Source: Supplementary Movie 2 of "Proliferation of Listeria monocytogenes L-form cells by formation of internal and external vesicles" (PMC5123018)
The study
L-forms are bacteria that live and grow without a cell wall. The authors use a stable L-form derived from L. monocytogenes strain EGDe, which no longer needs penicillin to stay wall-less, and ask how such cells multiply.

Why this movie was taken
It is part of the basic live-imaging description of growing L-forms. Cells from a 1-3-day-old liquid culture were spun gently onto a glass-bottom dish, covered with soft agar of sucrose-containing L-form medium to limit Brownian motion, and kept at 32 °C on the microscope (100x oil objective). No drug treatment or fluorescent marker is mentioned for this movie. It is a single grey-scale panel that looks like phase contrast, in which cell material is dark and medium is paler; the paper does not name the imaging mode for this movie. The printed clock runs from 0 to 399 min over 400 frames, so about 1 min per frame. No scale bar is visible in the two frames seen.

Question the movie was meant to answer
What happens to the shape and number of wall-less cells when one is followed for several hours?

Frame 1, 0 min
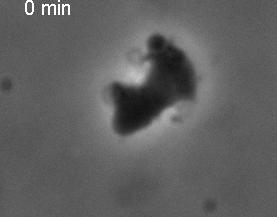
The main subject is a wall-less *Listeria*: cytoplasm, with its chromosomes and ribosomes, enclosed only by a fluid membrane. A walled *Listeria* is held as a rod by peptidoglycan and divides by building a septum at the FtsZ ring. The L-form has lost that casing, so sucrose in the medium must keep water influx from bursting it, and its shape depends on the balance between membrane area, volume and outside forces. In *Bacillus* L-forms, excess membrane synthesis drives proliferation without FtsZ. The movie asks how growth changes this cell's shape and whether it yields more cells.

At 0 min the cell is far from a sphere: two broad, dense lobes join through a continuous dark body around a deep concavity, with pointed corners. A bag with just enough membrane for its volume would round up, so this one probably carries surplus membrane, although the agar or adhesion to the glass could also be deforming it. Its uniformly dark interior suggests retained, concentrated cytoplasm. A small round knob at one tip may be a bud or an attached neighbour, and the faint bodies along the edge may be vesicles with little content. A single frame cannot show whether the lobes are one cell or several pressed together, nor whether division is under way.

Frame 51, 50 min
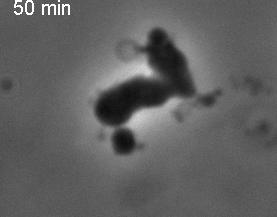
The L-form is turning its compact body into tubes and pinching rounded tips from their ends. From the start, corners are drawn out and pulled back within a few minutes, while the broad lobes narrow into arms and the lower lobe becomes a curved tail. One side corner extends into a short arm, and at 38-40 min its tip is a small dark bead with no clear link to the parent; by 43 min a thin strand joins them again. The tail follows: between 45 and 49 min its end swells above a narrowing waist, and at 50 min a dense, round body lies across a narrow pale gap from the parent's blunt end. The tail probably pinched off within these few minutes, though a thin tether could remain.

A fluid membrane with excess area can form tubes, and a narrow neck can then break without a septum, its ends sealing and rounding. The sphere's darkness suggests it carries cytoplasm. *Listeria* L-forms hold about 18 genome copies per cell on average (PMC3368840), so it may carry a chromosome, but none is visible here. The stalked, pale vesicle near the upper tip enlarges but stays empty-looking, so not every outgrowth receives much cytoplasm. The remaining two arms still meet at a sharp bend. Growth in total volume cannot be judged from these outlines.

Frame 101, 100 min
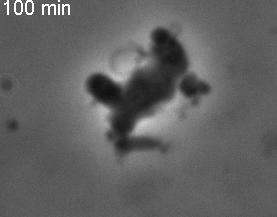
The L-form is becoming a branched set of lobes, but complete separation remains uncertain. The body that looked detached at 50 min touches the parent again within a minute or two and by 55 min has spread into a ragged tail; it then switches between bead and tail, so a thin tether probably persisted, though renewed contact is possible.

The main arm beads abruptly. It is a smooth tube at 62 min, but by 64 min its cytoplasm sits in dense domains separated by paler necks. These necks shift and refill, and by about 90 min the body is again broadly continuous, so the first beading of the main body reverses. That speed suits a shape instability of membrane already made.

On the opposite side, the parent extends a tapered arm until about 76 min. Its shaft pales at 78 min as cytoplasm gathers in the tip, and by 84 min a dense body stands beside the rounded parent, although it soon touches again. At the far end a corner drawn out at 82 min swells into a knob, then a smooth oval lobe on a narrower base by 100 min. Without a wall, such irregular, reversible shaping needs no fixed division plane. The pale vesicle widens without darkening, suggesting it gains membrane and fluid but little cytoplasm.

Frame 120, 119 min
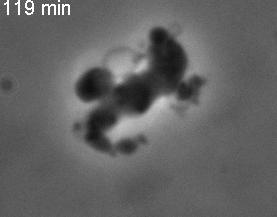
The L-form is now breaking up into beads along its length, the clearest sign so far of a route to several cells without a septum. The side lobe changes first: its broad base narrows as it rounds up by about 110 min, and by 119 min only a paler zone lies between it and the parent. The main body changes late and fast. It still has drawn-out corners at 113 min and is a smooth tube at 116 min, yet three minutes later its cytoplasm sits in a rounded central lobe and a smaller lower one, joined by a grey bridge. The thin tail also becomes beaded near its end.

This resembles pearling, in which tension makes a fluid membrane tube unstable, so its contents collect in swellings between thin necks. That is too quick to need new growth at that moment, though earlier membrane synthesis probably supplied the tube. The grey bridges may still carry cytoplasm, so scission is unproven, and earlier constrictions here have reversed. The pale vesicle still gains no visible cytoplasm.

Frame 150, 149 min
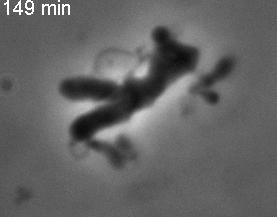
The L-form has reversed its beading rather than completing it. Until about 125 min the pale bridge beside the central lobe persists, but by 131 min dense cytoplasm runs through it again, and the main body is one continuous, uneven tube ending in a longer lower arm. Those necks therefore had not sealed, so the last note's "breaking up" was premature for the main body.

From 127 to 130 min the central lobe shows a grey disc inside a dense rim, then loses it. *Listeria* L-forms can make vesicles inside the mother cell (PMC3368840), so this may be one passing through focus, but a fold could look similar for so short a time. A second empty-looking vesicle is clear at the lower arm's tip by 149 min.

The side lobe stretches from a near-sphere into a sausage shape. Its inner end touches the parent at 127-130 min, stands off at 134 min and meets it again by 139 min, through a retained tether or contact. Without a wall, this is probably a membrane tube rather than a restored rod.

The small clump opposite is a better candidate for separation: it moves clear of the parent and extends into two stubby bodies, though a fine tether could be invisible. The beaded tail becomes a fainter, partly defocused cluster, still apparently stalked to the lower arm.

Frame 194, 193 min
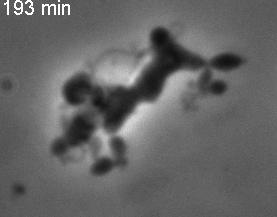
The L-form is moving its cytoplasm to the ends of its two arms and thinning the membrane between, so pearling has resumed and gone further than before. The lower arm changes first: by 156 min its tip is dense while its shaft pales, and by 171 min only a thin grey stalk joins them. That link broadens again at 178-180 min, then the tip stretches into a spindle. By 193 min it is a lumpy body with a smaller bead, apparently clear of the parent's newly pointed end. Scission is plausible, but pale membrane may still link them.

The side arm's outer end rounds up by 164 min. Its connection swells around a pale centre between about 158 and 172 min, and at 180-182 min the lobe itself is a dense ring around a pale disc. Both fit an internal vesicle or a thin, emptied patch, so compartments with little cytoplasm may not be confined to the parent's edge.

The clump I thought separate now looks less so: one of its bodies becomes a pointed spindle aligned with the parent's drawn-out corner, as if a tether were pulling on both, although renewed contact is possible. The tail had not collapsed; back in focus, it is a chain of beads, some now dense enough to suggest they hold cytoplasm.

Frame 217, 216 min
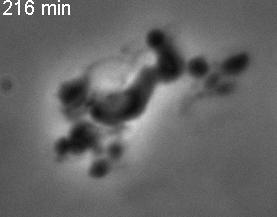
The L-form is pearling again, this time at its drawn-out corner, where the whole sequence can be followed. The corner is a slim tube from about 200 min and still a blunt rod at 207 min. At 208 min cytoplasm has swollen its tip on a grey neck, and at 209 min a round, dense body sits across a pale gap from the withdrawn corner, where it stays to 216 min. Slow extension followed by rod-to-bead conversion in about two minutes fits a membrane instability acting on surplus area already made. Scission is likely but unproven, since a thin tether would be invisible here and a faint grey thread lies in the gap in some frames.

The lower tip I called apparently clear meets the parent's side again from about 200 min, through a tether, contact or overlap, before the parent's end withdraws and rounds by 210-212 min. The parent's shaft also starts to pale below its upper lobe.

The lower half of the parent develops a pale centre, first at about 200 min and then within a dense crescent from 211 min. This may be an internal vesicle displacing cytoplasm, or the neighbouring pale vesicle, still empty-looking, overlapping or indenting it.

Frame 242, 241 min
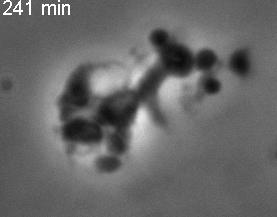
The L-form is holding dense cytoplasm in its upper lobe while its lower half throws out new protrusions. The shaft between them narrows and pales by about 233 min as the upper lobe looks rounder and fuller, which fits flow along a still-open tube. The lower half grows a corner by 234 min, a stub by 237 min and a slim, grey tube by 241 min. About eight minutes is fast for new synthesis alone, so this is probably existing surplus membrane being drawn out with little cytoplasm. A second, denser projection reaches the small beads of the tail and now meets one, through a retained tether or contact. The side body also shoots a column along the pale vesicle at 237-240 min and begins to shorten it by 241 min, so not every extension goes on to pearl.

The pale centre is sharpest as a ring at 223-225 min, separate from the large pale vesicle, which makes overlap with that vesicle less likely. It weakens at about 236-237 min but is visible again by 239-241 min, so an internal vesicle drifting through focus is more likely than a transient fold.

The bead formed last time stretches, rounds again and touches the upper lobe without visibly merging; its scission remains unproven. Below it, the faint clump becomes a compact dense body at 233 min, through gathering of cytoplasm or a return to focus.

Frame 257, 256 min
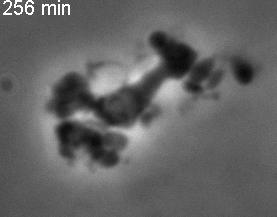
The L-form is testing two protrusions with different outcomes. Within three minutes the slim tube gathers material into a terminal bead. A grey stalk still holds the bead at 246 min, and by 251 min small, pale bodies sit close against the parent, so the tether probably shortened and drew it back. The denser lower projection rounds up but keeps a broad link until about 252 min. By 254 min a pale gap crosses its base and the body lies against the neighbouring cluster. That neck failed quickly, as expected for a pearling instability, making this a good scission candidate, although a thin tether could persist.

Connections also rearrange: the two bodies beside the lower half lose and regain their link between 242 and 245 min, and the upper one then shows a dark bridge to the parent, through contact or a reopened tube.

The parent's pale centre is again a round grey disc within a dense rim by 250-251 min. Its repeated return in the same half strengthens the case for a persistent internal vesicle.

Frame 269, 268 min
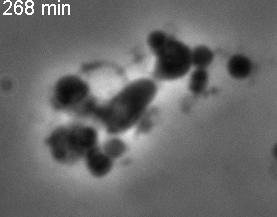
The L-form drains the shaft of its main body to the point of breaking, but the two halves keep finding each other. The shaft that fed cytoplasm into the upper lobe is still a continuous grey tube at 257 min, yet at 258 min its middle has emptied and each half ends in its own bulge or stub. The facing stubs then reach toward each other, meet through a grey bridge at 262 min, part again at 263 min and stay pointed until about 266 min, as if a thin membrane tether still pulled on them. By 268 min the lower half has a blunt, round end, the upper lobe's stub has withdrawn, and a narrow pale gap lies between them. This is a good scission candidate, but the rejoining at 262 min shows that a clear gap here need not mean sealed ends. Slow thinning followed by failure within a minute or two suits a neck instability rather than a septum.

Smaller bodies also round up, including the one farthest beyond the upper lobe. The rounded body beside the lower half loses its clear bridge, then regains a grey link by 266 min, so that connection still reverses. The parent's pale disc is sharp again from 266 min. Whether either half carries a chromosome is unknown.

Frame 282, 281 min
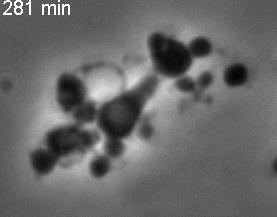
The L-form is turning its side bridge and the neighbouring cluster into separate-looking beads, while its main body shows that the failed shaft may still be tethered. The side bridge swells at 272-274 min, loses its visible link to the parent by 277-279 min, and by 281 min is a small grey bead between the parent and the rounded body. Necks narrowing at both ends of a short tube fit pearling. The cluster changes faster: it lengthens at about 277 min, and a dense sphere sits at its outer end by 279 min. Its former neighbour below stands clear from about 274 min, another scission candidate. The grey bead that parted from the parent at about 254 min does the opposite: it meets the parent's lower end again from about 275 min, through a tether or simple contact.

The parent's blunt upper end is redrawn toward the upper lobe from 270 min, becoming a slim grey neck as cytoplasm fills the base, and it briefly seems to bridge the gap at 272 and 278 min. A tether probably persisted, although a fresh protrusion is possible. The pale disc stays visible in that swelling base throughout, strengthening the case for an internal vesicle. Beside the upper lobe, one small body becomes two, though whether they were already distinct is unclear.

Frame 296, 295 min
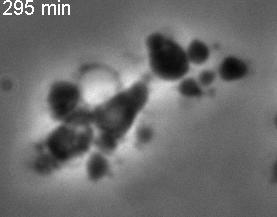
The L-form is reopening connections faster than it completes cuts, so its cell count is still unsettled. By 283 min the grey bead beside the parent has become a thin strand joining the parent to the rounded body. The strand darkens by 288 min and is a broad bridge by 295 min, so the bead was probably a swelling on an open tube, although contact could look similar. The neighbouring cluster shows the same reversibility: its inner lobe rounds into a distinct bead by 288-290 min, then rejoins by 293 min.

The parent's upper neck stays drawn toward the upper lobe until about 290 min, then quickly shortens and thickens as cytoplasm fills it. The thin grey strand left ahead of its blunt tip by 295 min supports the persistent-tether idea. At the opposite end, the parent now tapers into its attached bead.

The farthest body alternates between round and pointed while staying dense, suggesting a slack membrane with surplus area. The two small bodies beside the upper lobe repeatedly look like one, so their apparent doubling was probably not division.

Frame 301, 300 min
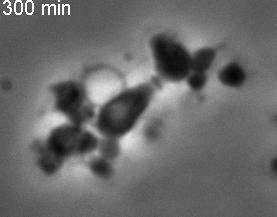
The L-form is rounding off its main body by pinching its tapered lower end into a bead. The taper turns grey by 297 min as cytoplasm withdraws into the parent, and by 299 min a round grey bead sits across a narrow pale gap from a smooth, blunt end. Draining, necking and rounding within about four minutes fits pearling of existing membrane. At 300 min the bead touches the parent again, so scission is unproven; its paleness suggests little cytoplasm, though defocus could contribute.

The side bridge, broad at 295 min, shrinks to a bead by 296 min, regains a grey link, then shows a pale gap at 300 min. The rounded body now has a pointed corner and meets the cluster below, through contact or a tether.

Toward the upper lobe, the parent's strand carries a tiny bead, supporting a persistent tether. The body beside that lobe stretches into a spindle with a fine thread at its tip, again suggesting slack membrane. The internal pale disc persists.

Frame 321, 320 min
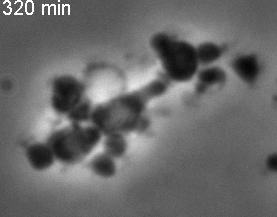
The L-form is draining its main body into the neck facing the upper lobe. The taper lengthens from 303 min and swells into a knob on a narrower stalk at 314 min. The stalk refills to a smooth cone at 315-316 min, then by 318-320 min a grey bead forms again near the upper lobe. Making, losing and remaking a bead within about six minutes fits pearling of existing membrane on a tube that is still open. The upper lobe keeps the terminal knob it has carried since the start, now drawn into a broad horn.

The grey bead pinched from the parent's lower end is clear of it at 303-307 min but meets it again from about 312 min, so that scission remains unproven. The bridge between the side body and the cluster narrows from 307 min to a thin, beaded strand, so they are probably still linked. The cluster's outer end sharpens into a dense sphere; earlier blurring there was partly defocus.

Beside the upper lobe, the bead that pearled from its corner at 209 min and the clump's rounded body stand apart from 313 min; these were already distinct bodies, so this is not a new division. The internal disc persists, with the parent's cytoplasm now thinned around it.

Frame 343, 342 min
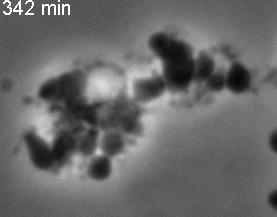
The L-form is releasing the neck bead as a sizeable lobe, then its main body loses its clear outline. The stalk to the bead first widens at 324-327 min as cytoplasm refills it, and both stay joined at 331 min. By 335 min an oval, grey lobe stands across a pale gap from the parent's newly rounded end. The gap persists to 342 min, making this a strong scission candidate, although a tether could remain; the lobe now meets the upper lobe.

The parent keeps its internal disc within a dense rim until 338 min, but by 342 min it looks mottled, with no clear disc. It may be fragmenting or reshaping, perhaps out of focus; lysis cannot be excluded. A dark bridge to the side body thickens from 335 min, so that link has probably reopened.

The cluster's inner body turns lumpy by 324 min and shows a distinct small bead by 335 min, while its outer sphere draws out into a horn by 342 min, so even rounded bodies can still deform.

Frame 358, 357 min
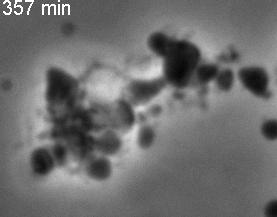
The parent L-form has survived the mottled phase and is shedding a new bead, so the lysis I could not exclude now looks unlikely. Its rounded outline and grey interior return by 347-350 min, and by 353-357 min its dense cytoplasm lies mainly in a crescent along the outer side, probably pushed there by the internal vesicle. From 343 min its outer corner extends a projection that repeatedly forms a small end body and reattaches. At 355 min it is one slim, dark arm; a minute later it is a round bead, and at 357 min an oval body stands clear, with tiny beads near the parent. Breakup of an arm within about a minute again fits pearling, though a tether could remain.

The cluster's horned body loses its broad inner link by about 347-350 min. It is still rod-shaped at 356 min and a sphere beside a smaller bead at 357 min. Between it and the side body, dense rounded lobes visible at 350 min become many small dark patches, which overlap and defocus make impossible to count. The released neck lobe stretches into a taper still meeting the upper lobe, so its independence remains unproven.

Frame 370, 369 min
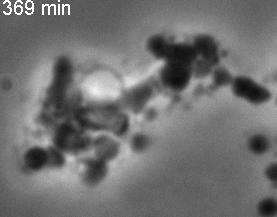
The upper L-form lobe, compact until now, is turning into a branched, beaded body, so the cytoplasm it collected earlier is being redistributed. Between 359 and 363 min its outer corner reaches the two small bodies beside it, and by 365 min a curved arm arches between them. At 368 min two separate rounded beads replace that arm, and by 369 min dense lobes sit on narrower bridges again, with a grey bead beyond. Part of the arm probably comes from those small bodies, through reopened tethers or contact, so bodies that had stood apart are not secure as independent cells.

The farthest body lengthens from about 362 min, shows a slight waist by 367 min, and is a sausage by 369 min, now almost touching the bead. The side body is also drawn into a slender column. Both fit surplus membrane being pulled out rather than restored rods.

The parent's latest bead rounds up and remains clear, strengthening that scission candidate. From 364 min the dark patches again look like dense lobes, so they were probably overlapping bodies rather than fragments. The parent flattens around its pale interior.

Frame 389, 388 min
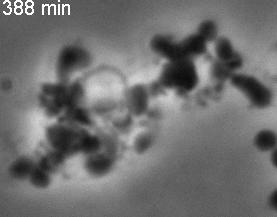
The L-form is now pearling across most of its branches, leaving a looser chain of dense lobes. The upper lobe's outer arm repeatedly separates and rejoins until about 378 min. By 388 min it carries a terminal bead, while a neighbouring beaded piece stands across a pale gap and meets the farthest body, through contact or a tether. The side column thins below a swelling head from about 378 min, probably as cytoplasm gathers at its tip. The cluster's outer sphere lengthens from 378 min, then becomes two lobes on a knobbly chain between 385 and 388 min, so its earlier rounding was not final.

The neck lobe also rounds up, leaving a small bead between it and the upper lobe.

The parent is still a grey oval at 385 min, but only pale patches and a small crescent remain by 388 min. It may have fragmented, left focus or lysed; its earlier recovery argues for caution. The pale vesicle remains empty-looking.

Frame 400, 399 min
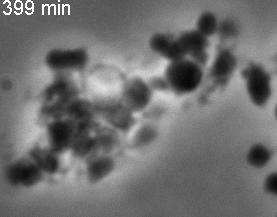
The L-form ends the movie still pearling at its edges, with its clearest late separation at the farthest body. That body is drawn into a pointed neck toward the beaded piece at 390 min, and by 391 min it has rounded up, leaving a tiny bead where the neck was. Small beads and its neighbour meet it again at 395-397 min, then it stands clear at 399 min with a small knob. Breakup of a neck within a minute fits a membrane instability, although a tether may persist.

The side column's head becomes a short, rod-like body by 389-390 min, with only a faint grey stalk below; a wall-less cell can take this shape without regaining peptidoglycan. The upper lobe rounds toward a sphere, but its branches still meet it. The cluster's outer end switches between two or three rounded lobes and a single outline until 399 min, so those lobes are not settled as separate cells.

Where the parent lay, a smaller grey body with a dark rim keeps coming back, at 389-391, 393-394 and 397-399 min. It may be what remains of the parent after it lost cytoplasm to beads, seen through changing focus, so complete lysis looks less likely. Over 399 min, one compact mass has become many lobes without a visible septum, but how many are independent, viable cells remains unresolved.

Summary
A *Listeria* L-form has no wall to fix its shape or division plane, so a fluid membrane, probably with surplus area, lets it form tubes, lobes and beads. At 0 min it is one compact, dense, two-lobed mass. It draws out arms and rounds off a tail tip by 50 min, but the tip soon rejoins. Its main body beads at 64 min and again at 117-119 min, and both times cytoplasm refills the necks, the second time by 131 min. From about 193 min beading becomes more widespread: a drawn-out corner turns from rod to bead between 207 and 209 min, and the main shaft fails at 258 min, rejoins at 262 min and parts again, although the neck is later redrawn. Lobes and beads form at 318-320, 334 and 356 min, and by 388 min most branches are chains of dense bodies. Slow extension followed by breakup within one to a few minutes fits a pearling-like instability of membrane made earlier. The parent becomes paler and loses its large outline by 388 min, but a smaller grey body recurs there to 399 min. By then many bodies of unequal size and density remain clustered.

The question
The movie answers shape clearly and number only partly. The L-form changes from one compact mass (0 min) to a branched, beaded body (193 min), then a cluster of rounded, elongated and irregular lobes (268, 342 and 399 min), with no visible septum. The dark projected area of the group rises about 1.9-fold between the first and last 20 min, as expected if it grows while dividing up its cytoplasm, although flattening and spreading could contribute. Distinct bodies clearly increase, and the farthest one stands well clear at 399 min. The main mechanism appears to be tube extension, necking and beading. No exact cell count is possible, because tethers may be invisible, lobes overlap and several apparent cuts reversed. Dense bodies entering from the field's edge cannot be counted as progeny. Whether the products carry chromosomes or can grow is not shown.

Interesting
First, necks that look closed often reopen, as at 50-52, 258-262 and 281-295 min. Cytoplasm may keep exchanging between lobes long before scission. In the same study's bleaching movie, bleaching one small L-form body roughly halves the fluorescence of a connected body within about 20 s while an unconnected control stays near its level, so strings of beads can share cytoplasm. I am fairly confident of the reversals here, less so of continuity rather than contact; the same bleaching test on lobes like these, with a membrane dye, would settle it.

Second, a pale vesicle beside the parent at least doubles in width by about 150 min, then stays about the same size and empty-looking to 399 min. A pale disc appears inside the parent at 127-130 min and recurs from about 200 to 338 min, and the side lobe shows a similar ring at 180-182 min. *Listeria* L-forms are known to make internal vesicles that look pale at first yet contain nucleic acid and protein (PMC3368840), and another movie of this study shows them enlarging inside a cell. I am confident of the outer vesicle's pale appearance and moderately confident that the parent's disc is internal; membrane, DNA and medium-tracer dyes with optical sectioning would test both, and whether the pale compartments are truly empty.

Third, the side column's head is a short, rod-like body from 390 to 399 min. It may be a tube under tension, a pair of lobes, or conceivably restored peptidoglycan, which I think unlikely. Other lobes take sausage shapes and lose them here, as at 149-164 min. Fluorescent D-amino acids and longer imaging would distinguish these.

